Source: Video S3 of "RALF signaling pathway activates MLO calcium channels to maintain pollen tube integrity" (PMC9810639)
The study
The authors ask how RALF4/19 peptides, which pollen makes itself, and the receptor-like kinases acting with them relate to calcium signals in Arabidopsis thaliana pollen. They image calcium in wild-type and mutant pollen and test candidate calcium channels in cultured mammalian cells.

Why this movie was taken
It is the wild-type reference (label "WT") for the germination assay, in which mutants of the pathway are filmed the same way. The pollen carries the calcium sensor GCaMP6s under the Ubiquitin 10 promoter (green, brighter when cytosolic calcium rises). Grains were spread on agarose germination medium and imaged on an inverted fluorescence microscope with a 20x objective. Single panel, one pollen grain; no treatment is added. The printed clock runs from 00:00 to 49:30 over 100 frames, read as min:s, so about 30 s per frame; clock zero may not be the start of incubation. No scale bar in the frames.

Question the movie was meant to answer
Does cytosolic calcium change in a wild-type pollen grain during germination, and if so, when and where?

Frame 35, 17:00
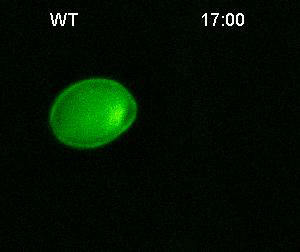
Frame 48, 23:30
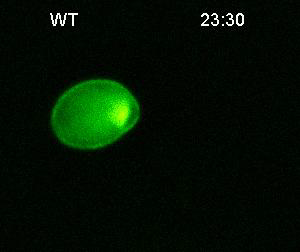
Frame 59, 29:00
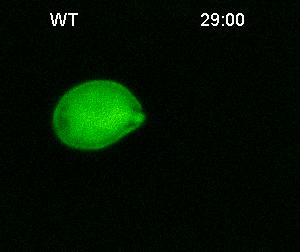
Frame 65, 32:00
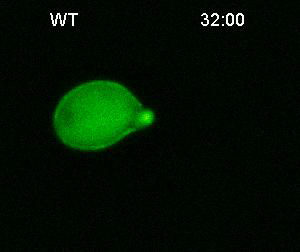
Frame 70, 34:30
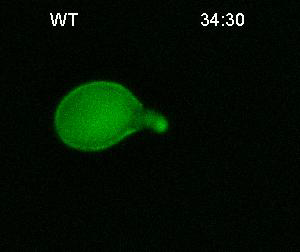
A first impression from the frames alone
Calcium polarity collapses as the wall is breached. The patch fades while the middle and far end brighten between 27:30 and 29:00, exactly as the tongue crosses the cap. This differs from the earlier shut-offs, when the body also went dim. The grain thus seems to redistribute calcium or release it widely at breach, rather than simply ending an episode. A sudden mechanical change could alter stretch-gated channels at the pole, or cytoplasmic flow could carry calcium and sensor. One breach in one grain cannot separate cause from coincidence.

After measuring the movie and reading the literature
Calcium bright spot shifts into emerging pollen tube
In the one pollen grain seen pushing out its tube, the bright calcium patch inside the grain faded while a bright spot formed in the young tube and the rest of the grain brightened for about two minutes, but one grain cannot show whether the tube's emergence caused it.

What cannot be tested comes first: this is one tube emerging from one grain, filmed every 30 s with a single-wavelength sensor and no reference dye. None of the four other movies shows a tube emerging. Cause is therefore open.

The observation itself is real. Before germination, calcium was high in a patch beneath the future exit site. Between 27:00 and 29:00, as the tongue appeared, the centre of that patch lost about a third of its displayed brightness while the middle of the grain rose 23% and the far end 30%. The patch did not return. In both earlier shut-offs, patch and body dimmed together. The wall rim and its sharpness stayed stable, and green alone gives the same direction, although the pole-region integral then falls only 4% by 29:00.

"Collapse" is too strong. A bright spot formed in the tongue as the patch faded, nearly matching it by 32:30, so the polar signal changed place. Nor did a fixed amount of signal simply spread out: the visible total rose about 18% between frames 52 and 59.

The evidence on cause points both ways. Against a special role for breach, four body-wide flashes of similar or larger size preceded it, and 42% of all frames lie within 90 s of such a flash, so the timing is unremarkable. A MARIS R240C grain floods without producing a tube. For a role, in the other six large flashes the pole held or rose; it fell only at the one beside breach, 1 of 7. An onset test places the tongue first, then polar loss and far-end rise, then the body. That test overturned my first impression that the body leads, although its baseline includes the tail of an earlier flash. The far end also stayed brighter afterwards.

My preferred account is handover of the calcium focus to the tube tip, overlapping one of the grain's recurrent rises. Breach-triggered calcium entry and movement of cytoplasm with sensor both remain possible.

The source paper states the broad sequence, aperture spike then tip-focused signal, and none of its figures or supplements plots a wild-type grain through emergence. The nearest independent study describes evenly distributed small oscillations, larger ones propagating to the aperture before protrusion, then quiet. Another reports minutes-long elevations without a fixed onset. What remains new is a small detail in one grain: the patch falling while the body brightens at emergence. Fast ratiometric imaging of many grains would settle it.

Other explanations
1. Breach-triggered calcium entry or release through the grain. For: onset order, net rise in visible signal, unique decoupling (1 of 7 flashes). Against: similar or larger body flashes occur without breach (4 of 4 pre-breach, +13 to +34%); R240C floods without a tube; the middle may already climb from frame 52. n = 1. About 0.2.

2. Cytoplasmic flow or sensor movement: patch cytoplasm enters the tongue and dimmer organelle-rich material replaces it; displaced material could also raise the far end lastingly. For: the pole ends below mid level, the tongue fills, far/mid keeps rising. Against: flow alone does not explain an 18% total rise, unless material also moves in depth in widefield. No reference fluorophore. About 0.2.

3. Focus, lamp, drift or display artefact. Against: stable rim and edge, green-only direction. For: clipped display, single wavelength, pole integral only -4% in green at frame 59. About 0.1.

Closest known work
Nearest: PMC11136663 (opened). GCaMP6 in Arabidopsis pollen, also 30 s frames: small oscillations evenly distributed in the cytosol, then large ones propagating to the aperture and leading to protrusion, then a resting phase. Same: grain-wide and aperture calcium episodes around germination, quieter afterwards. Left as new: polar fall with simultaneous body rise at emergence, in one grain; not in the passages read.

PMC9810639 (source, opened): same movie; aperture spike, then tip signal. Patch loss and body rise not described.

PMC12043234 (opened): R-GECO1 elevations lasting minutes before germination in all 13 cases, no fixed onset. Supports recurrent episodes; no redistribution at breach in the passages read.

PMC4404733 (opened): bulging, vesicle and actin polarization; no calcium imaging in the passages read.

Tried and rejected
Body rise leads the tongue: claimed in my first draft, withdrawn; the 2-SD onset test gives cap 56, pole/far 57, mid/body 58, though its 50-54 baseline includes decay of the frame 49 flash.
Fixed 7% lasting body elevation: withdrawn, 4-15% depending on baseline.
Body flash unique to breach: rejected, similar or larger earlier.
Body flash simply like the others: only partly, since the pole fell in 1 of 7.
Pure conservative redistribution: not supported, total rises.
Lamp, focus, duplicated frames: rim, edge and frame differences stable.
Clipping as sole cause: green-only agrees in direction, weakly for the pole.
Replication: 0 of 4 other movies show emergence.

